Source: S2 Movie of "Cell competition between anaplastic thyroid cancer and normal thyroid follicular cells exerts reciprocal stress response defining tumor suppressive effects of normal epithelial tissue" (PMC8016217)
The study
The authors grow human anaplastic thyroid cancer cells (ACT1 line) into small clusters, add normal human thyroid follicular epithelial cells (NTECs, spontaneously immortalized), and test how the two cell types affect each other in co-culture.

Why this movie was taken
It follows a caspase reporter in living, untreated co-culture. ACT1 cells were grown for 3 days before NTECs were added; imaging began 48 h later, after 30 min with CellEvent Caspase-3/7 Green reagent. Single field, 10x objective, phase contrast (grey) with fluorescence overlaid. Green: activated caspase-3/7, a marker of apoptosis. Red: in the matching figure, Qtracker 655 preloaded into ACT1 cells; this movie's caption does not mention it, and little red is visible in the first frame. The cell types are not labelled in the frames. The caption gives 24 h of observation and the methods one image every 5 min, but the frame count does not clearly fit both, and the small printed clock is hard to read. No scale is given for the movie.

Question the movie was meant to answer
Does caspase-3/7 become active in the co-culture, and if so when, where and in which cells?

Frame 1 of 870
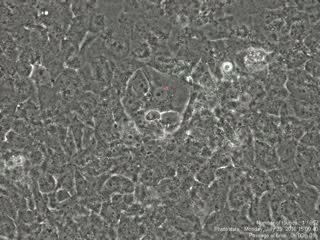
Two human thyroid epithelial populations share this dish: a small island of anaplastic carcinoma cells (ACT1) and the normal follicular cells (NTECs) added around it, which have now been in contact for about two days. In other epithelia, neighbours hold one another in a sheet through junctions, and mismatched neighbours can compete, with the losers dying or being extruded. The experiment asks whether contact here pushes either cell type into apoptosis. The reporter is a caspase-3/7 substrate (DEVD peptide) joined to a DNA dye; executioner caspases cut it, and the freed dye lights up the nucleus.

The culture is already a nearly continuous sheet. Caspase-3/7 signal is only a trace, barely above background over a few cells just outside the central group, so executioner activity is at the edge of detection. That group, including one broad, flat cell with a clear nucleus and nucleolus, keeps a sharp border against more granular surroundings. Qtracker-labelled ACT1 clusters in the study's other co-culture movie look the same, and the broad cell carries a Qtracker speck, so the group is probably ACT1 and its surroundings mostly NTECs; the label is too sparse to prove it. A rounded, refractile cell nearby has lost its spread shape; it could be in mitosis, detaching or dying, but without clear caspase signal it cannot be called apoptotic.

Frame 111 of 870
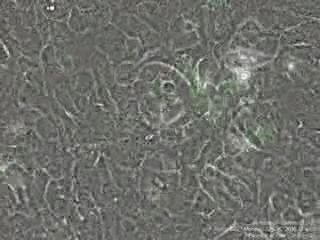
Executioner caspases become clearly active in cells just outside the central island, so apoptosis is under way at one part of its border. The trace of reporter already there strengthens across a patch of neighbouring cells over roughly the first two hours, then is weaker by the current frame. The island keeps its arched edge without clear signal, while a round, dark-cored, bright-rimmed body moves from its lower margin to its middle; an engulfed cell, a cell lying on top or a vacuole could each look like this. If the island is ACT1, the dying cells are probably NTECs, but identity remains unproven and video compression smears the signal too much to assign it to single nuclei.

The clustering could reflect competition or a death signal shared among neighbours. Yet separate patches farther from the island, including a brief one at the field edge, show that contact with this island is not required. The later dimming may mean dye leaking from dying cells, or loss of focus, and need not mean recovery.

The rounded cell now lies against the large granular one and has neither divided visibly nor respread, making mitosis less likely; detachment or death remains possible.

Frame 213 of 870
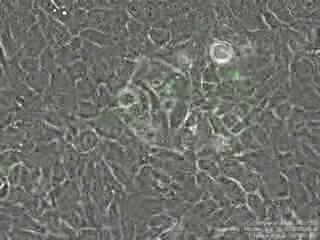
Executioner caspases are now active within the central island as well as beside it, so death is not confined to the surrounding cells. The diffuse patch outside the border fades early. Inside the island, the round, dark-cored body collapses as weak reporter appears over it, and a compact, bright caspase-3/7 focus follows right beside its last position, consistent with dye on a condensing nucleus, before dimming and breaking up. Diffuse Qtracker label fills the part of the island just above, so the dying cell may be ACT1; the sharper specks around the fading focus are less informative, because colour compression can produce such fringes. An NTEC lying over the island, or engulfed in it, could look the same. Weaker signal then appears at the island's opposite edge, where a cell has rounded up by the current frame.

The large granular cell beyond the island has rounded into a refractile sphere and stays that way for most of the interval without dividing. It carries no clear caspase signal; the compact signal lies next to it, near where the smaller rounded cell was last seen. Delayed mitosis or detachment both fit the sphere. The reporter marks the island and its margins, but does not show which population is losing.

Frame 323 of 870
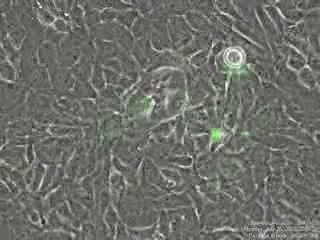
A cell outside the island shows a clear apoptotic sequence: it contracts into a phase-bright, irregular body with little reporter, then, more than an hour later, gains a strong, compact caspase-3/7 signal. Contraction probably reflects early loss of adhesion or low caspase activity pulling in the cytoskeleton, while visible dye requires enough cleaved substrate to bind DNA. Its position among the surrounding cells suggests an NTEC, but a stray ACT1 cell would look the same.

At the island's flank, diffuse signal gathers around a bright, shrunken body, while the earlier focus inside the island fades. The island's outline also draws in, especially along its lower border, which could reflect cell loss, compaction or neighbours advancing over it.

The large sphere has neither divided nor respread, and its outline has become smaller and smoother; ordinary mitosis now looks unlikely. Caspase signal persists against its margin, but compression prevents assigning it to the sphere or the cell beneath.

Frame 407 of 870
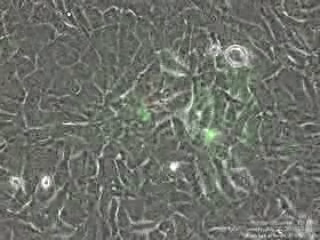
The island is losing its rounded form while caspase-3/7 stays active at its flank and among the cells beside it. Its arched upper margin holds for most of the interval, then gives way to a smaller, angular outline with a thick, bright edge facing the neighbours. Contraction of the broad cell, loss of a cell, or neighbours pulling or pushing in could each do this; phase contrast cannot separate them.

At the flank, diffuse reporter gathers into a compact signal around the shrunken body, then shrinks beside the reappearing Qtracker specks. That sequence fits nuclear condensation and breakup, probably in an ACT1 cell, though debris remains possible. The apoptotic cell outside keeps its bright signal throughout, so dye can stay with a corpse that neighbours have not cleared.

Late on, several cells well outside the island turn compact and refractile without caspase signal. They may be dividing, but the earlier apoptotic cell also brightened before its reporter appeared. The large sphere still has not divided or respread.

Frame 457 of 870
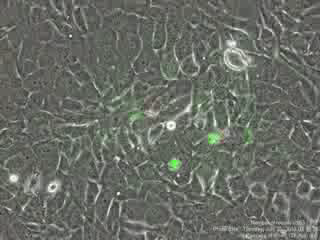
A second cell outside the island now goes through the same sequence as the first: one of the compact, refractile cells noted last time, just below the island, loses its brightness and then gains a caspase-3/7 signal that ends strong and compact. It had been round for about an hour. For this cell, rounding was an early step of apoptosis rather than mitosis, with the dye lighting up once executioner caspases had cut enough substrate.

The first apoptotic cell keeps its signal. Marks resembling Qtracker beside it are probably colour-compression fringes, so its identity is unchanged: likely an NTEC, possibly a stray ACT1 cell. A weaker, elongated caspase signal appears on its far side and lasts to the current frame, perhaps another dying cell. The flank signal in the island weakens, probably as that corpse breaks up or loses dye.

At the island's lower edge a cell has newly rounded, then shrinks to a smaller, brighter body without reporter. It could be dividing or entering the same death sequence. The rounded cells far from the island also remain caspase-negative, and the large sphere, now slightly oval, still has not divided.

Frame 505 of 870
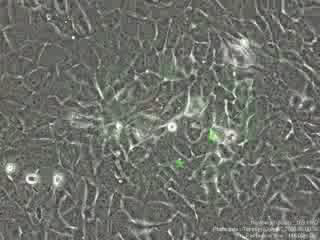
The two apoptotic cells outside the island are now in late stages of death. The second reaches its broadest caspase-3/7 signal early, then shrinks to faint fragments, as expected if its nucleus breaks up, the dye leaks out or neighbours engulf the remains. The first keeps a smaller, dimmer focus, while a granular, rounded body swells beside it. This may be its own blebbing cytoplasm or a neighbour rounding up. The island's flank signal and the elongated signal on the first cell's far side are nearly gone, although an abrupt whole-image compression change makes the timing of both losses uncertain.

The large sphere finally loses its smooth outline and becomes irregular and spread, with no clear caspase signal. It may be re-adhering or losing membrane integrity; respreading would weaken my case against delayed mitosis.

The rounded cell at the island's lower edge stays caspase-negative and undivided. Far from the island, another cell rounds up, and a close pair elsewhere might be new daughters, but no division was captured.

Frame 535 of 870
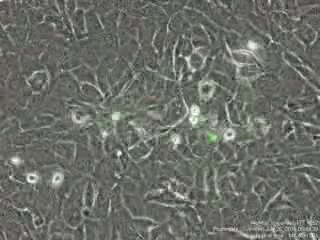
At the island's corner a broad, angular cell quickly contracts into a bright ring beside the thick corner of the border, and within about half an hour two touching spheres of similar size stand there. Mitotic rounding and cytokinesis could give this order. Yet ring and bright corner are already distinct early on, so two neighbouring cells rounding together fits as well. Faint caspase-3/7 signal lies against the lower sphere, and an apoptotic cell can also split into lobes. Respreading would support daughters; strengthening reporter would support death.

Just above, another cell rounds into a ring with no clear signal, so rounding here still does not predict fate.

The second apoptotic cell outside the island loses its last clear reporter at a compression refresh, so a weak remnant may persist; breakup, dye loss or clearance would fit. The first keeps a dimmer focus. The granular body beside the first tightens into a smooth, separate, caspase-negative sphere, favouring a rounding neighbour over that corpse's blebs. The island's lower-edge cell turns irregular, still without reporter, leaving mitosis less likely.

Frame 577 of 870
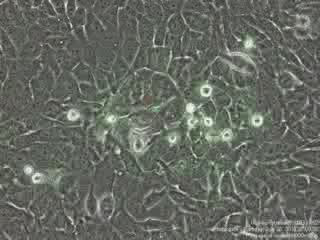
Apoptosis now reaches one of the rounded cells far from the island: it loses its refractile sphere as strong caspase-3/7 signal appears there, then the signal fades to a diffuse smear, as expected if the dying nucleus breaks up or leaks dye. Compression makes the exact onset uncertain. Its two rounded neighbours stay caspase-negative, so even adjacent cells differ in timing or fate.

At the island's corner, a third sphere appears beside the presumed daughters, and none has respread or clearly gained reporter. This weakens the division reading; rounding neighbours or apoptotic lobes would also fit. The ring-shaped cell above tightens into a smooth sphere, and cells on both sides of the island round up too, suggesting widespread loss of spreading, mitotic or otherwise.

The first apoptotic cell's focus is nearly gone. The island's thick lower edge gives way while a broad upper arch becomes distinct, and a cell below contracts into a ridged, caspase-negative body, probably redistributing tension along the border.

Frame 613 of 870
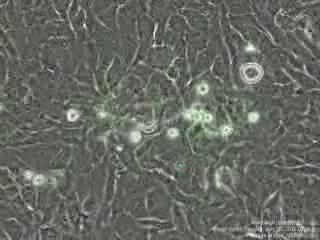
Apoptosis now looks the likelier fate of the cluster at the island's corner: its spheres draw together without respreading, and caspase-3/7 signal strengthens over them in the second half of the interval. This argues against division there, although compression could spread one cell's reporter over its neighbours.

Outside the island, the large cell that had flattened from a sphere pulls back into one within about half an hour and then holds that shape, undivided and caspase-negative. Reversible rounding of this kind needs working actomyosin and adhesions, so the earlier flattening was probably re-adhesion rather than loss of membrane integrity. The ridged cell below the island likewise tightens into a smooth, caspase-negative sphere, while curved folds persist beside it, perhaps in a neighbour it pulls on.

Below the island, faint reporter sharpens into a small focus with no large refractile body, exactly where the second apoptotic cell had broken up. It is probably that cell's condensed or engulfed remains rather than a new death. The far apoptotic cell's smear fades further, and its rounded neighbours remain negative. The island's upper arch breaks into angular borders, so its boundary is still being remodelled as cells round up.

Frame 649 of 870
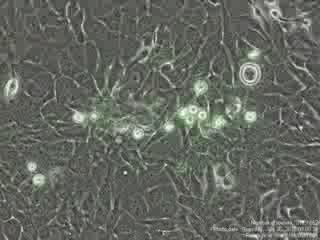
More cells lose their spread shape across the culture while caspase-3/7 signal stays weak and patchy, so loss of adhesion or contraction is running ahead of detectable executioner activity. Between the corner cluster and its outer neighbour, a flat cell shrinks into an irregular, phase-bright body in the second half of the interval. Its uneven outline suits apoptotic blebbing better than mitotic rounding, but no compact reporter marks it yet. Far from the island, another cell narrows steadily into a refractile oval without caspase signal, so contact with this island is not needed for rounding.

The corner cluster resolves into four spheres that neither respread nor condense into a clear nuclear signal. Diffuse reporter around them keeps apoptosis likely for at least one, not proven for all. The small focus below the island persists, then becomes faint and scattered; breakup or dye loss would fit, though a compression change coincides.

The large sphere outside remains intact, undivided and caspase-negative. Rounded cells can therefore persist without soon committing to either visible fate.

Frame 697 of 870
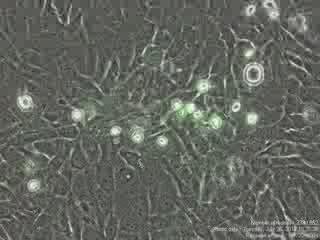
Apoptosis now takes a second member of the rounded group far from the island. The smaller of the two remaining spheres abruptly loses its refractile outline as strong caspase-3/7 signal appears. The signal persists for a while, then fades to faint, granular remains, consistent with nuclear breakup and dye loss. Its touching neighbour stays round and caspase-negative, so death in this group is staggered. Each cell may cross its own threshold for executioner activation, although a signal from the first death could contribute.

The corner cluster's spheres shift against one another without respreading, and reporter strengthens over part of the cluster at the end, supporting apoptosis there; compression still prevents assigning it cell by cell.

The irregular body beyond the cluster tightens into a small, smooth, caspase-negative oval, which weakens my blebbing interpretation. Along the island's lower edge, another irregular cell rounds up beside two existing spheres, and the far-off oval also becomes spherical, all without clear reporter. Loss of spreading therefore continues to outpace detectable caspase activation.

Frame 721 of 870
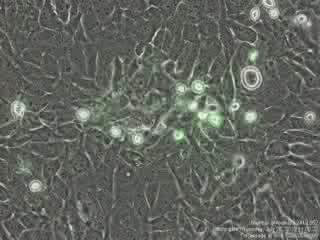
Apoptosis now reaches one of the rounded cells along the island's lower edge. It shifts toward the corner cluster while caspase-negative, then shows a strong, compact caspase-3/7 signal at the end, so it was round well before executioner activity became detectable. A compression change coincides, making the exact onset uncertain. The shift suggests weak anchorage, perhaps with neighbours pulling on it.

In the corner cluster, one sphere moves away while the reporter beside it stays behind. That sphere is therefore probably still caspase-negative, its earlier signal belonging to a neighbour or a cell beneath. The outermost member loses its ring-like outline as its signal strengthens, which fits apoptosis in that cell. Clear, thin-walled compartments open next to it, either swollen blebs or gaps left by contracting cells.

Elsewhere, a granular patch below the cluster contracts into a ring without reporter, so rounding keeps spreading. The last sphere of the far group remains negative, and its neighbour's remains fade.

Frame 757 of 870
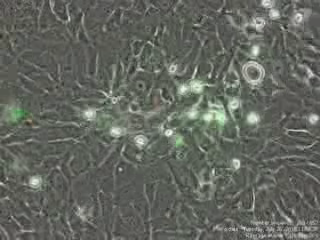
Apoptosis now takes another rounded cell well away from the island, on the side opposite the corner cluster. It stays spherical and caspase-negative for more than half of the interval, then loses its refractile outline as strong caspase-3/7 signal appears and persists. A compression change blurs the exact onset. Marks resembling Qtracker emerge beside it only after its signal does; colour-compression fringes explain them at least as well as ACT1 debris, so its identity stays open.

The apoptotic cell at the island's lower edge shows its broadest, strongest reporter mid-interval, then loses its round body and shrinks to a dim remnant, fitting nuclear breakup, dye loss or clearance. Beside it, an irregular body tightens into a small, caspase-negative sphere, and folds at the island's upper margin likewise contract into a tiny ring, so the island keeps losing spread cells.

The corner cluster's clear compartments narrow while diffuse reporter persists, favouring transient gaps or blebs. The large sphere remains undivided and caspase-negative.

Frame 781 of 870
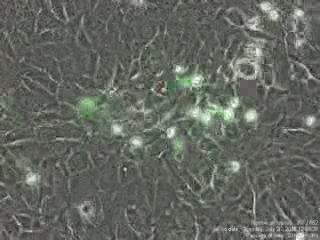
Executioner caspases switch on in two more rounded cells, on opposite sides of the island. Above the corner cluster, one of two touching spheres gains caspase-3/7 signal, loses its refractile outline as the signal peaks, then dims and smears. Its partner stays round and negative, so even touching cells die asynchronously. Across the island, another sphere gives way to a broad, persistent signal, suggesting that its cell body or nucleus is breaking down. A compression refresh blurs that onset, so the two deaths may not be truly simultaneous.

Inside the island, diffuse Qtracker label gathers into a compact, bright-edged body without clear reporter. This is probably an ACT1 cell contracting or rounding, though concentrated debris remains possible.

The earlier apoptotic cell far from the island loses most of its signal at the field edge, fitting dye loss, detachment or clearance. The large sphere flattens into an oval, then an irregular outline, still caspase-negative; this could be partial re-adhesion, pulling by neighbours or loss of integrity.

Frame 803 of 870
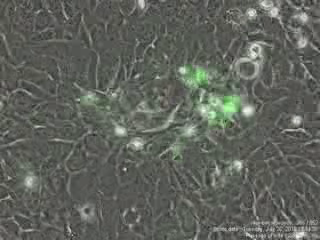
Executioner caspases now activate in the sphere above the corner cluster that had stayed negative while its touching partner died. Caspase-3/7 signal appears over it early, about 35 minutes after its partner's, replaces its refractile outline, peaks mid-interval and begins to shrink. A death signal passed between the two could explain this close succession, but so could shared stress with slightly different thresholds. The small sphere beside them remains negative.

Within the corner cluster, signal spreads and ends strongest where an outer sphere has lost its outline, making more than one death there likely. The separate sphere just beyond it stays round and negative. Across the island, the broad signal collapses to a dim remnant, fitting late nuclear breakup or dye loss.

The large cell regains a smooth round outline, undivided and caspase-negative, which argues against loss of integrity. The Qtracker-labelled body loses its bright edge and most of its label without clear reporter. This weakens my reading of a stably rounding ACT1 cell; flattening, detachment or moving debris would fit, and compression obscures the timing. A lower-edge sphere also shifts and becomes diffuse without strong reporter, possibly losing integrity or respreading.

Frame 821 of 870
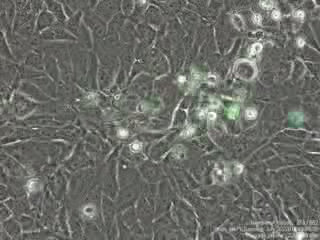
Apoptosis now appears in an isolated rounded cell beyond the corner cluster. It stays refractile and caspase-negative for most of the interval, then abruptly loses its outline as caspase-3/7 signal appears and strengthens. With no rounded cell touching it, direct transfer of a death signal from a dying sphere is less likely here. Shared stress or a diffusible factor remains possible, and a compression refresh blurs the onset.

Above the corner cluster, the pair that died in succession loses its signal steadily, starting before that refresh, leaving faint granular remains that fit nuclear breakup and dye loss. The small sphere beside them is still negative. Reporter in the cluster narrows to one outer cell, so the earlier broad signal probably overstated how many cells were dying.

Inside the island, weak reporter emerges, possibly a new death, while the thick lower ridge gives way to thin, branched strands, probably as contracting cells pull apart. Below the cluster, a granular patch gathers into a lumpy, caspase-negative body.

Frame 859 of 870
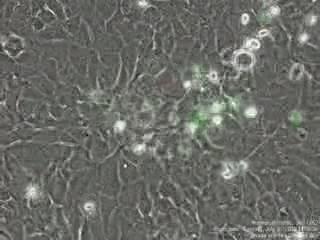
Executioner caspases now switch on in a second member of the corner cluster. The inner of two touching spheres loses its refractile outline as strong caspase-3/7 signal appears, and weaker reporter persists there to the end. Its partner stays round and negative. The outer member's compact signal becomes more diffuse, fitting nuclear breakup or dye leakage.

Far from the island, a rounded cell flashes positive and quickly dims, while the isolated dying cell peaks and then shrinks. Such scattered deaths point to shared stress or a diffusible factor at least as much as to contact with the island.

The island's curved ridge holds, then dissolves late. A broad ring on its lower edge contracts into small lumpy bodies, probably as cells lose adhesion. The weak reporter inside does not strengthen, so my suggested new death there is unsupported. Faint Qtracker label reappears in the island's upper part without clear caspase signal, so some ACT1 cells may survive. More cells outside round up caspase-negative, leaving which population loses unresolved.

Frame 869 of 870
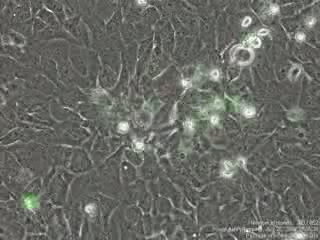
The last of three rounded cells in the far group, on the side opposite the corner cluster, now switches on executioner caspases. It had stayed round and caspase-negative for about ten hours, long after both neighbours died, so a death signal handed quickly from cell to cell does not explain this group. Strong caspase-3/7 signal appears within one imaging step, then the refractile sphere gives way to a broad bright patch. The isolated cell dims to a pale remnant and the corner cluster's signal weakens and spreads, fitting late nuclear breakup or dye loss. Weak reporter also appears over a small sphere touching the large round cell, possibly an early death.

Across the movie, caspase activation is staggered and widespread, beside the island, probably within it, and far from it, often in cells already rounded. Most spread cells around the island stay negative, and faint Qtracker persists in its upper part. Shared stress or a diffusible factor fits this scatter at least as well as contact competition; without clear identities or single-culture controls here, the losing population remains unresolved.

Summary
An island, probably ACT1, began within a sheet of mostly presumed NTECs with only a trace of caspase-3/7 signal beside it. Executioner caspases freed the reporter's DNA dye in individual cells, and each signal then faded as nuclei probably broke up. The printed image counter advances once per three frames, so one frame is about 1.7 min and the movie lasts 24 h. Signal was clear beside the island by frame 25 (40 min) and appeared within its outline by frame 145 (4 h). By frame 457 (13 h), compact signals marked cells outside it. Rounded cells rose from about one to fifteen, mostly between frames 430 and 675 (12–19 h), and weak signal covered the corner cluster. Asynchronous deaths followed near the island, including touching cells (763–785, 21–22 h), and farther away through frame 869. The island lost its smooth border, probably through contraction, cell loss and neighbour movement. Most spread cells stayed caspase-negative.

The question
The movie answers this partly. Caspase-3/7 clearly becomes active, from a trace at frame 1 to repeated strong signals through 869. Much of the activity lies in or around the island (145, 289, 433, 763), so a local effect is plausible. Six strong deaths (557, 671, 745, 823, 833, 863) lie at least two and a half island radii from its centre, so contact with this island is not required; shared stress, including from reagent or illumination, or a diffusible factor must be considered. Which cells die is unresolved. Qtracker is sparse, and specks hugging caspase signals (193–225, 457, 751) are probably colour-compression fringes. The study's other co-culture movie, whose label stays inside the cluster, is captioned as showing apoptotic NTECs beside ACT1, which favours NTECs outside the island. Few cells are rounded there at any time. Without single-culture controls, the movie cannot show that co-culture causes the deaths.

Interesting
1. Cells round up well before reporter appears: about one hour below the island (433), but four, seven and ten hours in the far group (557, 671, 863). ROCK1 cleavage by caspases drives forceful apoptotic contraction [PMC8087448], yet hours of rounding without signal suggest adhesion is often lost first. I am confident of the order, not the cause. Sensitive caspase FRET with an adhesion marker, with and without caspase or ROCK inhibitors, would test this.

2. Touching cells above the cluster died about 35 min apart, but the far group's deaths were three and five hours apart. Genetically alike cells given one death ligand switch abruptly after delays of 45 min to 12 h [PMC3343095], so thresholds alone could explain both. I have low confidence in spread. Ablating one cell and comparing neighbours' death times with randomized positions would help.

3. A large cell rounds by frame 213, flattens (480–577), rounds again within half an hour (577–593), briefly deforms and recovers (773–785), always undivided and without clear caspase signal. Reversible shape suggests a living, weakly attached cell rather than a corpse. Its double contour could be a cell inside another, mitotic arrest or a phase halo. Confocal imaging of membranes and histone-labelled chromatin would distinguish these.

